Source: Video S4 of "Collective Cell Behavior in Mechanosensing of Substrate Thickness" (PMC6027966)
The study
The authors grow human osteosarcoma MG63 cells on soft (1 kPa) fibronectin-coated polyacrylamide hydrogels bonded to glass, vary the thickness of the gel, and examine how single cells and colonies behave and deform the gel.

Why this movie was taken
It is part of the measurement of gel surface movement around growing colonies. Left panel: a colony on a thin gel (about 20 µm). Right panel: a colony on a thick gel (about 200 µm). Grey is phase contrast. Red fluorescent 0.5 µm beads embedded in the gel were imaged separately and tracked by image cross-correlation on a regular grid of points; the results are overlaid as arrows giving direction and size of in-plane displacement, coloured by the bar from blue (0 µm) to red (20 µm). In the study, displacements are generally cumulative, relative to 0 h. Clock in hours, 0 to 94 h, where 0 h is 2 days after plating; images were taken every 18 min. Scale bar 100 µm.

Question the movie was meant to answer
Where, in what direction and by how much is the gel surface displaced around a colony over time, and does this depend on gel thickness?

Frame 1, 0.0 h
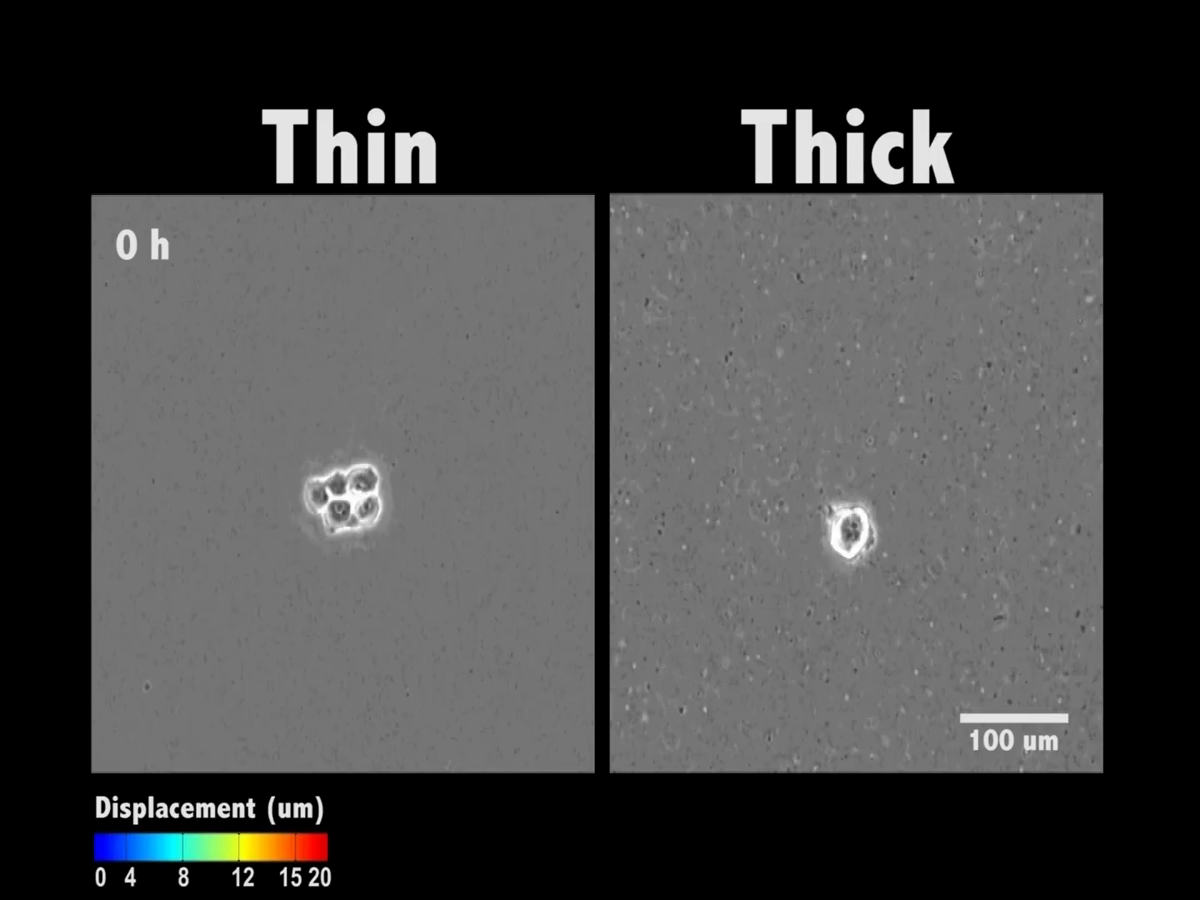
MG63 osteosarcoma cells grip the fibronectin on this gel through integrins, and their actomyosin pulls on those adhesions, normally drawing the surface inward beneath and around them. Cell-cell contacts let a colony combine its pulls, so its reach could grow as the cells divide. The gel is soft (1 kPa) but its base is fixed to glass. In an elastic layer, shear spreads sideways over a distance set by thickness or by the size of the contracting group, whichever is smaller. A 20 µm gel should therefore resist a colony and confine its deformation, whereas a 200 µm gel should yield more and carry movement further. The movie tests that prediction.

Two days after plating, the thin gel carries a compact cluster of about five cells roughly 70 µm across, and the thick gel a single cell or very small group about 40 µm across. Both look rounded and poorly spread, with bright phase halos suggesting tall cells, as is common on soft substrates. The absence of arrows does not mean the cells are relaxed: this is probably the reference state, so any earlier deformation is hidden. The unequal starting cell numbers will also matter, since more cells can pull harder regardless of thickness.

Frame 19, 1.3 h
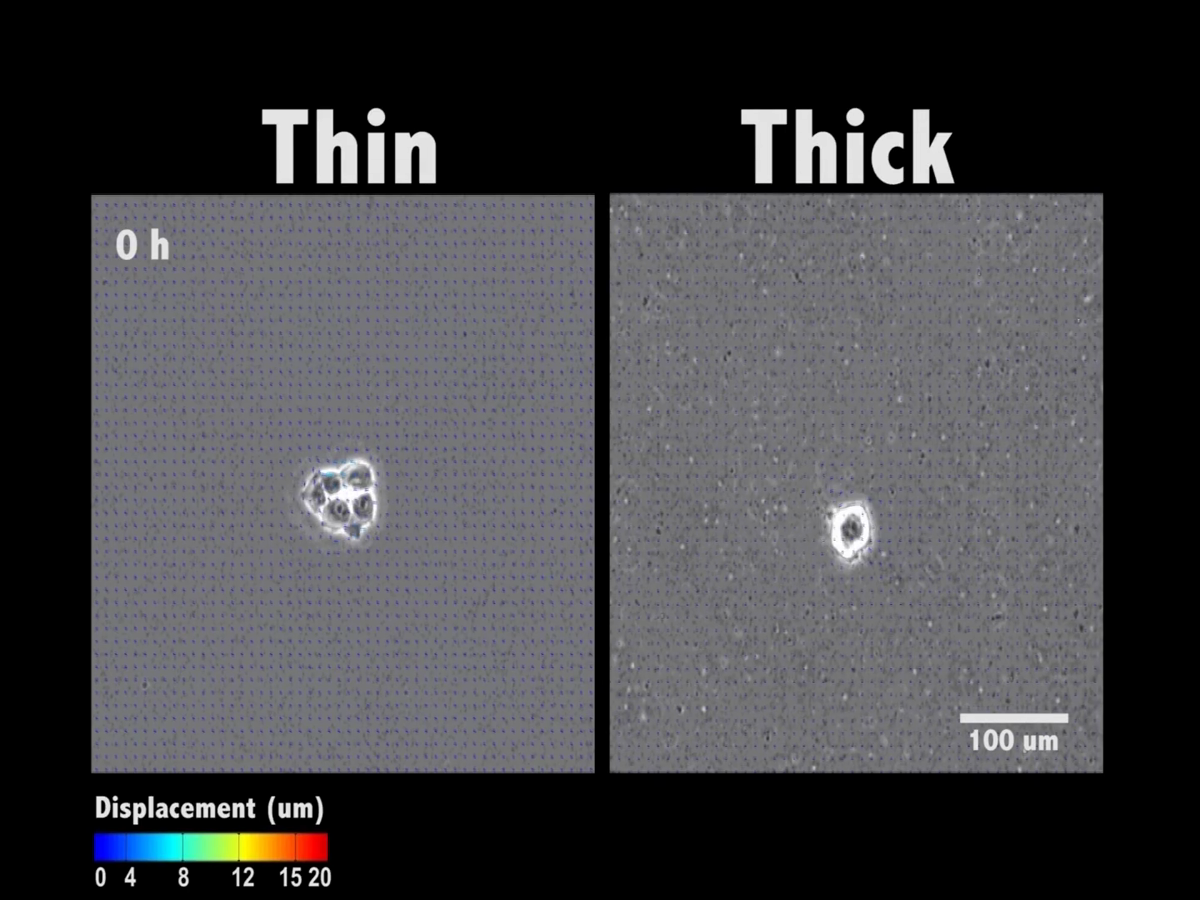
The thin-gel cluster is already moving its substrate, but only locally. Its cells stay joined while they jostle, turning the blocky group into a more triangular one as the lower edge pushes out, draws back and extends again. Actin-driven protrusion and actomyosin contraction probably drive this remodelling, shifting where the adhesions pull. The largest gel displacements, roughly 5 to 8 µm, lie beneath the cluster's upper margin and appear in the later part of the interval. Their direction is not clear enough to call inward.

The faint, nearly uniform arrows that arise across the whole thin gel are probably stage drift or registration error, because a bonded 20 µm layer should not carry a small cluster's pull that far.

On the thick gel, the cell or small group stays rounded with only slight outline changes, and displacement around it remains near zero. This does not yet contradict the thickness prediction, since fewer cells are pulling there and little time has passed: the clock still reads 0 h.

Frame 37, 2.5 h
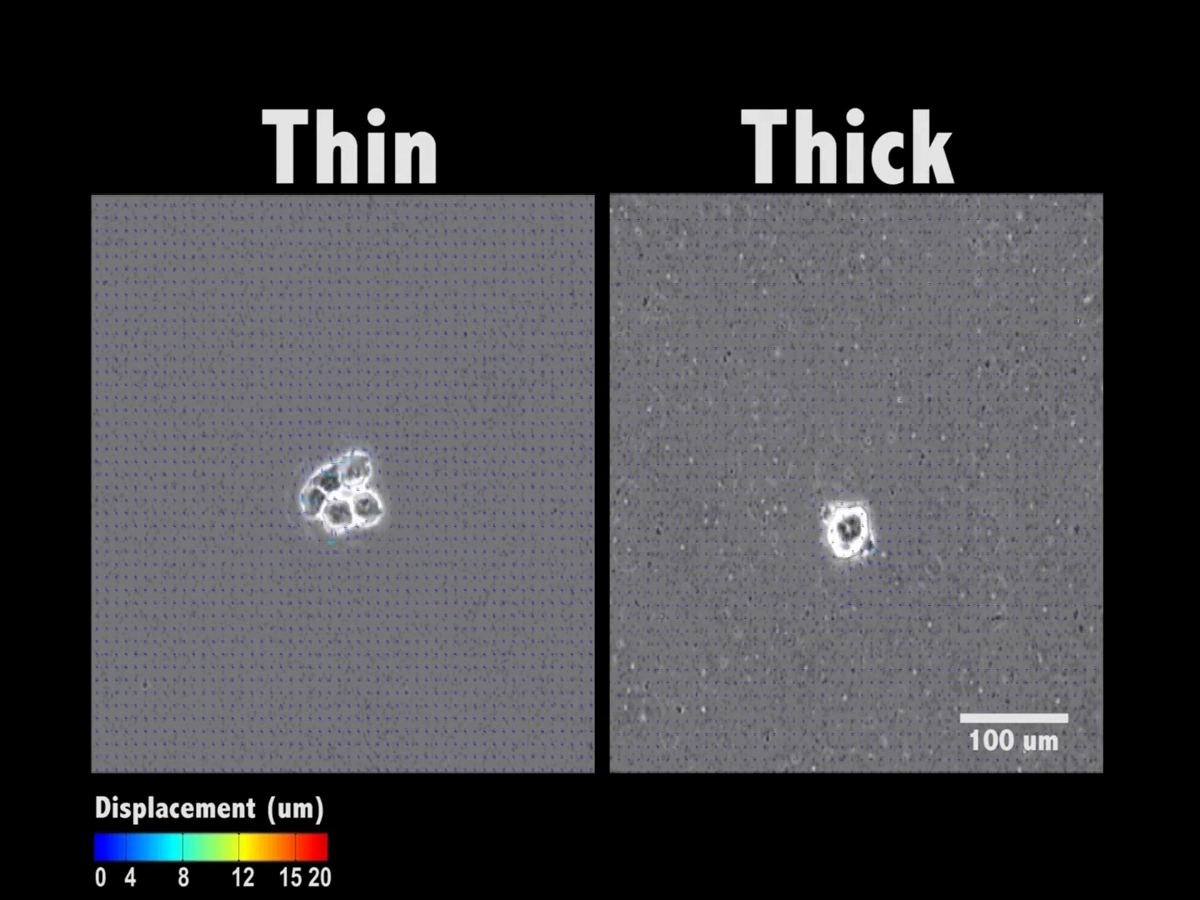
The thin-gel cluster is redistributing its pull around its edge while its cells stay attached. The lower protrusion seen earlier withdraws first. Later the two cells on the right separate at the margin, one shifting up and the other outward, opening a notch between them, while five cell bodies remain distinct. Changing cortical tension and adhesion turnover probably drive this. Displacement of roughly 5 to 8 µm now follows the upper and left margins, with an isolated spot just beyond the lower edge that strengthens late. The sharp fall-off beside these sites fits a thin layer held by its glass base, although single strong arrows could be tracking errors.

The thick-gel cell or small group is becoming more angular, with small extensions at its upper left and lower right. Weak displacements, only a few micrometres, appear near those two corners, as expected if opposite adhesions share one contractile load, but their direction is unclear. Thickness still cannot be separated from cell number.

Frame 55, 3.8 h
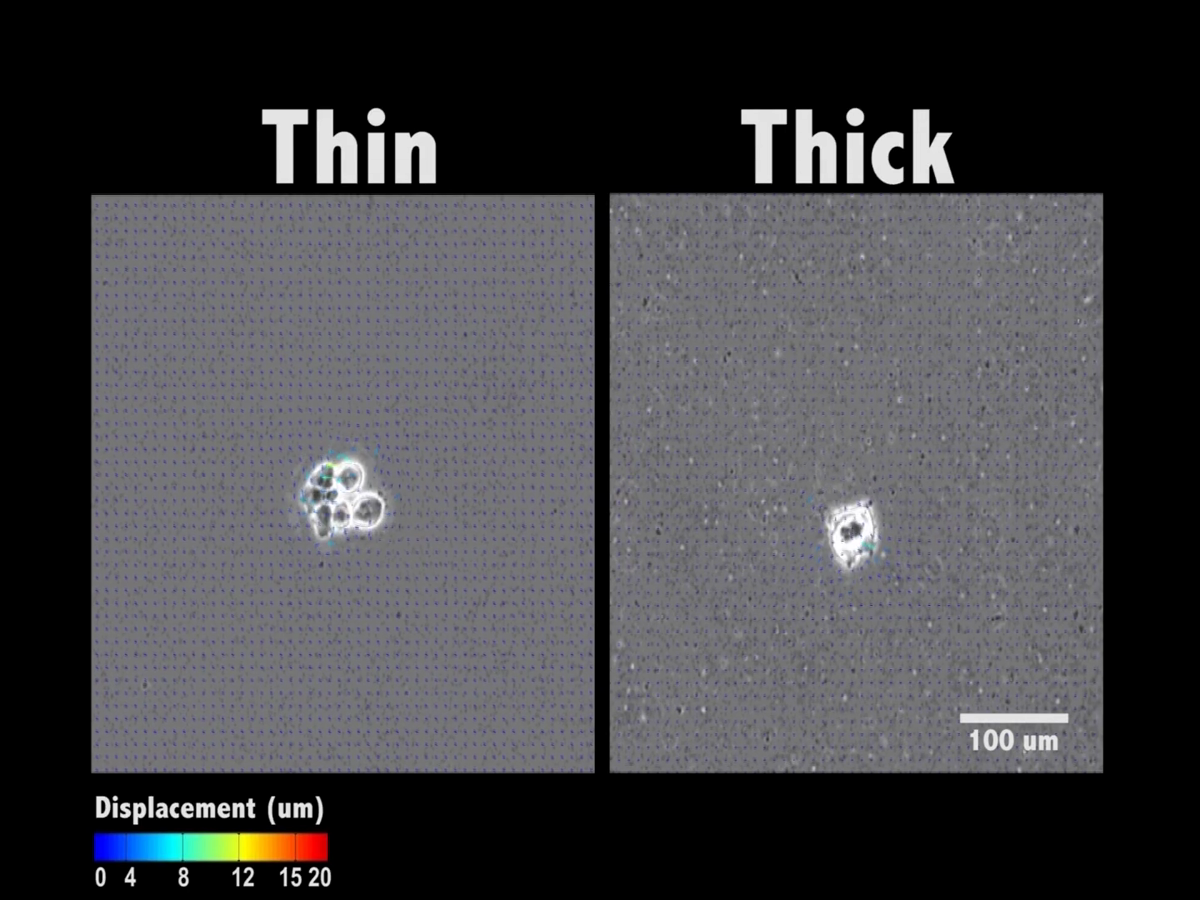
The thin-gel cluster is adding a cell by division while its pull deepens without spreading. Its lower-middle cell rounds up by about 3.0 h with a dark bar across its middle, probably the metaphase plate. It cleaves over the next 20 minutes or so, leaving two smaller bodies side by side, and the left one then lengthens downward as it regains its grip. Late on, the two right-hand cells also round up, as mitotic cells do elsewhere by raising cortical tension and loosening their adhesions. Displacement beneath the upper left margin reaches about 10 to 12 µm, yet falls off within a cell's width or so. The spot below the cluster persists and the lengthening cell points toward it, which could mean real traction, though cumulative tracking could also preserve an error.

The thick-gel cell or small group turns angular and extends downward late. Displacement at its lower right rises to roughly 6 to 8 µm, and weaker movement reaches past both corners. So few cells moving the gel this much hints at greater compliance, but is not yet a fair comparison.

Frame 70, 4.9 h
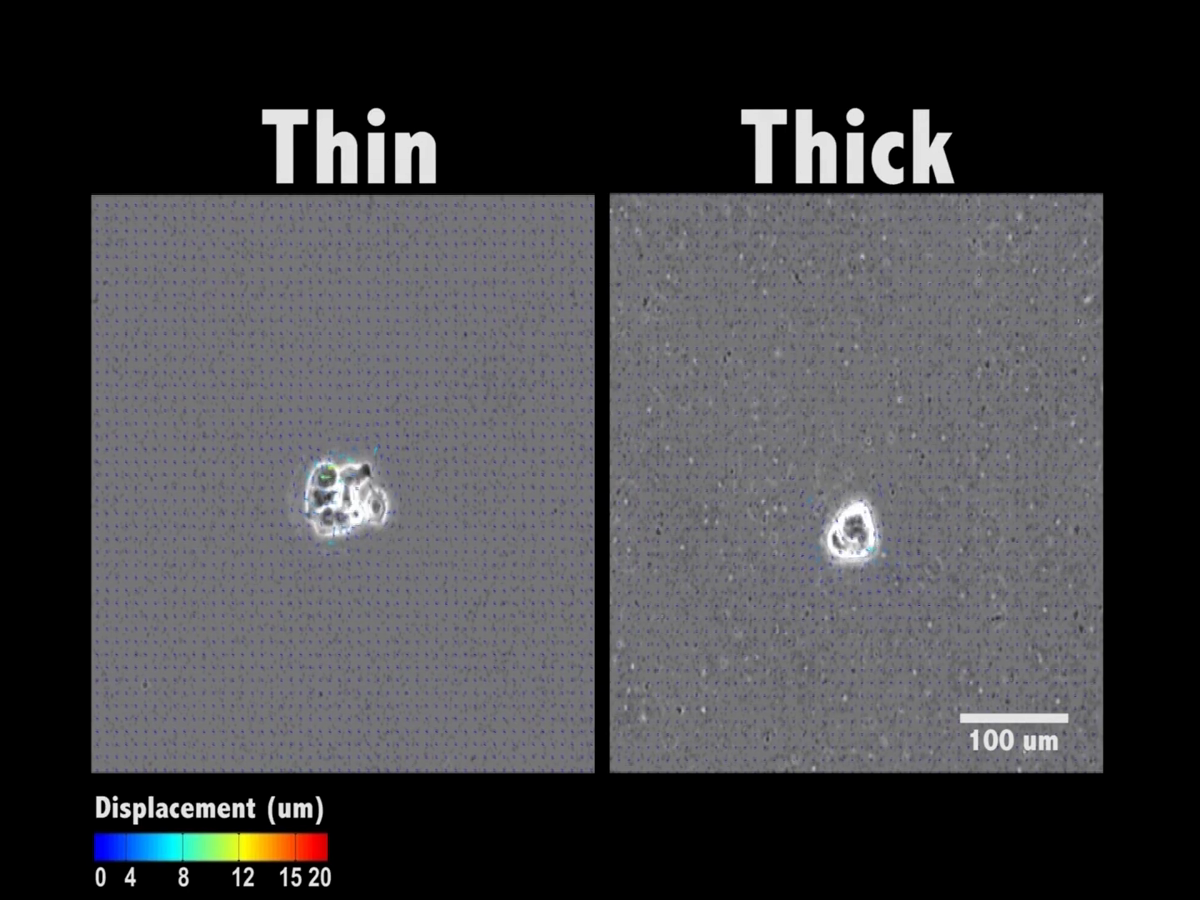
Two more cells of the thin-gel cluster divide almost together, while its gel displacement stays largely fixed. By about 4.0 h both right-hand cells are round and bright, each with a dark bar across its middle, probably a metaphase plate. Within about 20 minutes each is replaced by two bodies, bringing the cluster to about eight cells. The daughters stay small and bright at first, then begin to flatten again as irregular shapes, so they are probably rebuilding their adhesions. Such close timing could mean that the cells are recent sisters, which is a guess. The left-hand cells hold position, though the lower protrusion withdraws early. Displacement stays near 10 to 12 µm beneath the upper-left cell and does not spread, even as three cells have now divided, so new cells do not at once add measurable pull.

The thick-gel cell or small group retracts its downward extension and ends as a teardrop. Displacement at its lower right weakens, perhaps elastic recoil as adhesions there release. Weak movement remains around it, so the thickness comparison is still open.

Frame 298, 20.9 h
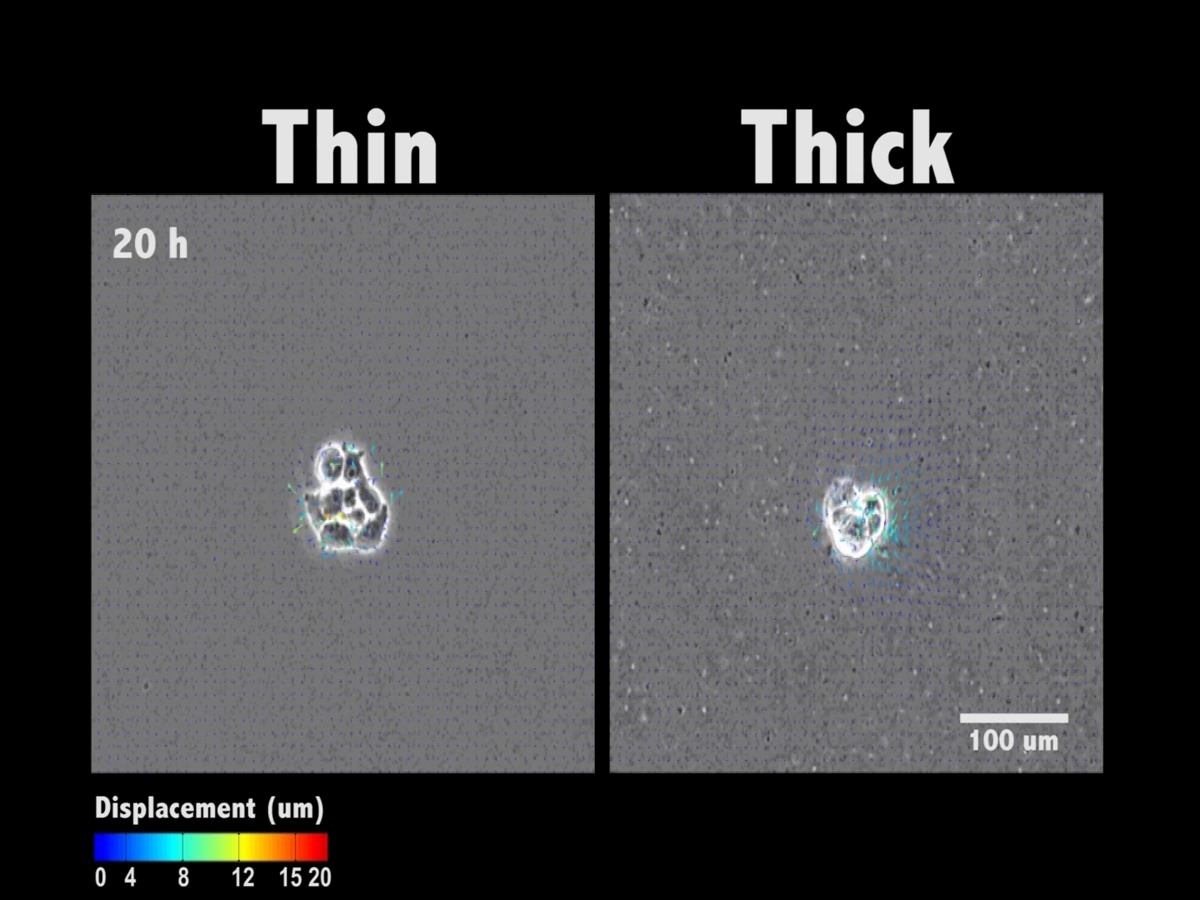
Both groups have gained cells, and the thick gel now carries displacement well beyond its colony. The thin-gel group reaches about nine bodies by about 7 h, soon after its cells have respread from the round of divisions, and is roughly 100 µm long at the end. The thick-gel group becomes a compact, heart-shaped colony of perhaps four or five.

The thick-gel displacement begins with a single protrusion. From about 6 h one cell pushes out at the upper right, spreads there until about 9 h, and is drawn back into the colony by about 12–13 h. Displacement first appears beside its neck, then by about 10.5 h covers the gel on that whole side, directed back toward the colony at about 8 µm near the margin and fading smoothly over several cell widths. It remains after the cell is drawn in. Probably the outlying cell gripped fresh gel and dragged it as actomyosin pulled it home, which would explain the right-sided bias.

The thin-gel cells exchange positions while staying attached, yet displacement of about 8–12 µm remains patchy, beneath them or at their margin. Some edge arrows point outward beside nearly still gel, so they are probably tracking errors. The fading background arrows support drift. Fewer cells moving more surrounding gel now makes cell number an unlikely explanation, favouring thickness.

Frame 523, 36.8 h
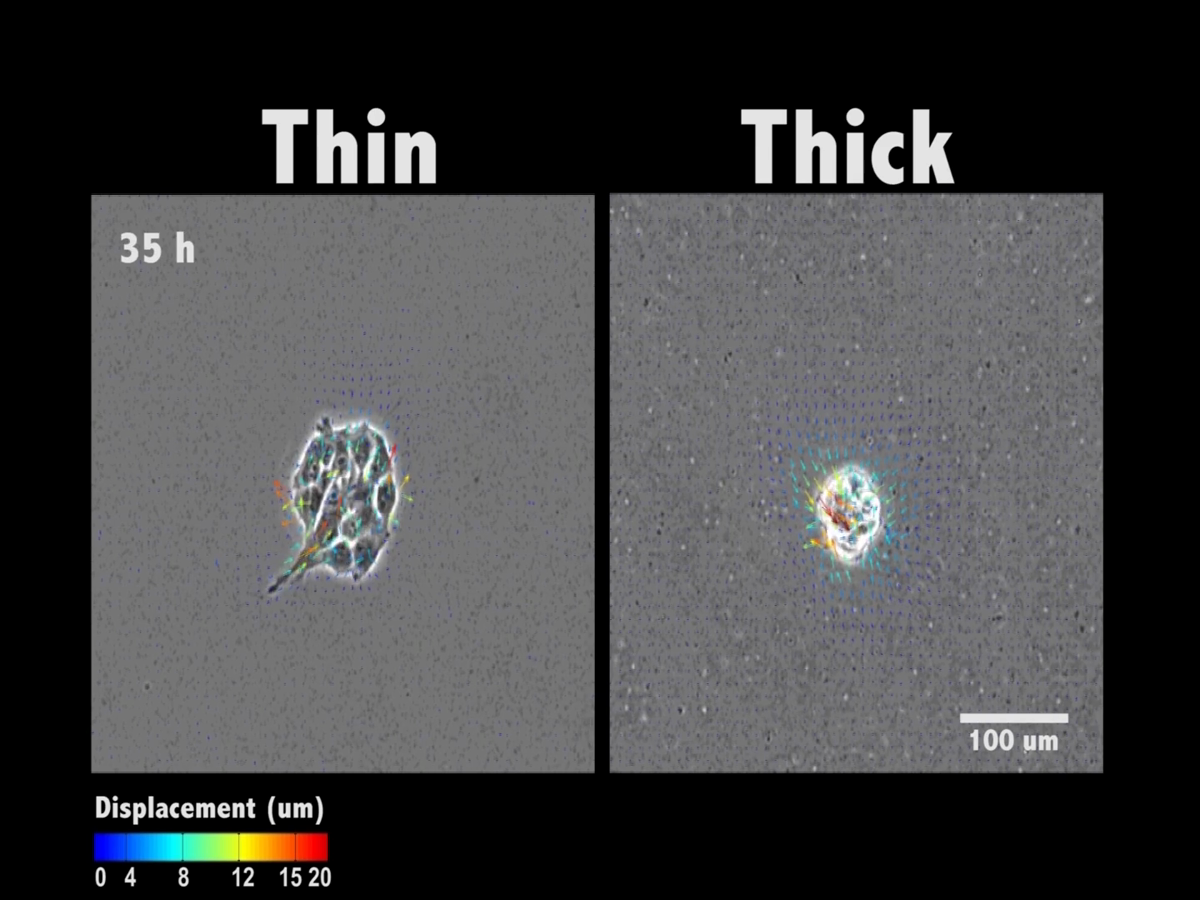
The two colonies now differ in form as well as reach: cells on the thin gel spread into a flatter sheet, while those on the thick gel stay heaped and phase-bright. The thin-gel colony approaches twice its earlier cell number and reaches about 150 µm in length. Several of its edge cells round brightly in turn from about 28 h, and a lower and an upper-right one are each soon replaced by a pair, so division probably drives this growth. From about 32 h a lower-left edge cell sends out a slender process that lengthens over about two to three hours, then thickens. Displacement aligned with it rises late to about 12–15 µm, as expected if new adhesions take up load. Beyond the edge, only a weak field reaches above the colony. The outward margin arrows, beside nearly still gel, remain suspect as tracking errors.

The smaller thick-gel colony pushes out an upper-left lobe from about 26 h and draws it in by about 33 h. Displacement on that side strengthens as the lobe is drawn in, peaking near 15–20 µm beneath the left side. The field now encircles the colony, aligned radially and fading smoothly. The earlier right-sided bias was therefore temporary, and the pull again follows the side where cells have just extended and retracted. The thin gel probably feels stiffer because the glass limits its shear, favouring spreading.

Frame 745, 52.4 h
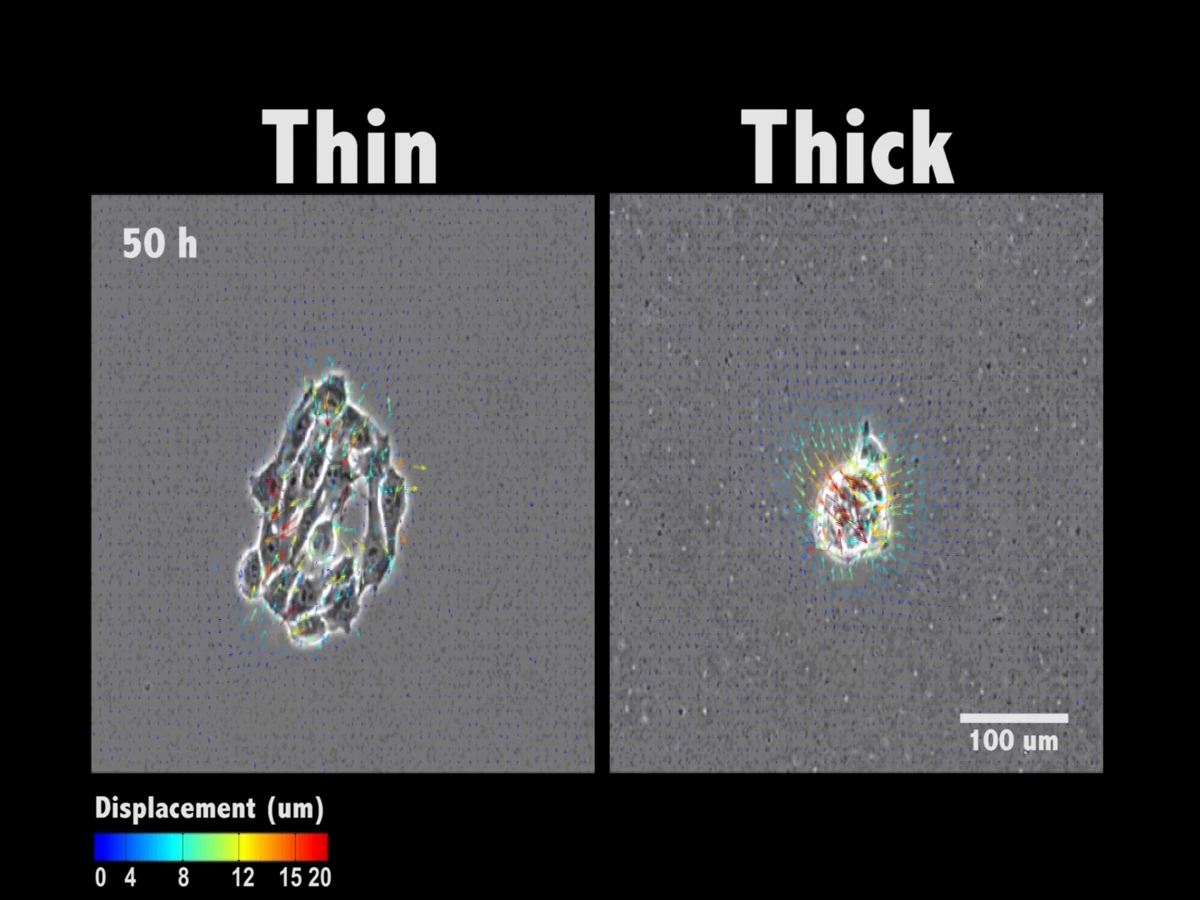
The thin-gel colony is spreading and stretching into a loose, aligned sheet, while the thick-gel colony stays compact and pulls a wider area of gel. The thin-gel process at the lower left broadens as cells move into it. An upper cell then extends a process roughly 60 µm long, rounds up at its tip and respreads, so both ends lengthen the sheet to about 250 by 150 µm, with most cells parallel to its long axis. A pale gap persists between right-hand cells, suggesting weaker cohesion, although a very thin lamella could look similar. Displacement reaches 15–20 µm in places beneath the sheet but is disordered. The bead images of the same colony show a simpler pattern: gel at both ends moves inward by a few micrometres, while gel along the sides hardly moves. The outward left-edge arrows kept their gel position for over ten hours before cells covered them, so they are probably tracking errors.

The thick-gel colony's pull surges around the 45 h clock reading. The colony rounds into a smooth dome, then inward displacement around it builds over about three to four hours, strongest at the upper left, and partly relaxes. Since the surrounding gel moves coherently, stronger contraction is the likely cause. Inward pull now fades over roughly 100 µm. Just afterwards one upper cell emerges and extends a pointed process, yet stays attached. Probably its neighbours' cohesion and the yielding gel limit spreading.

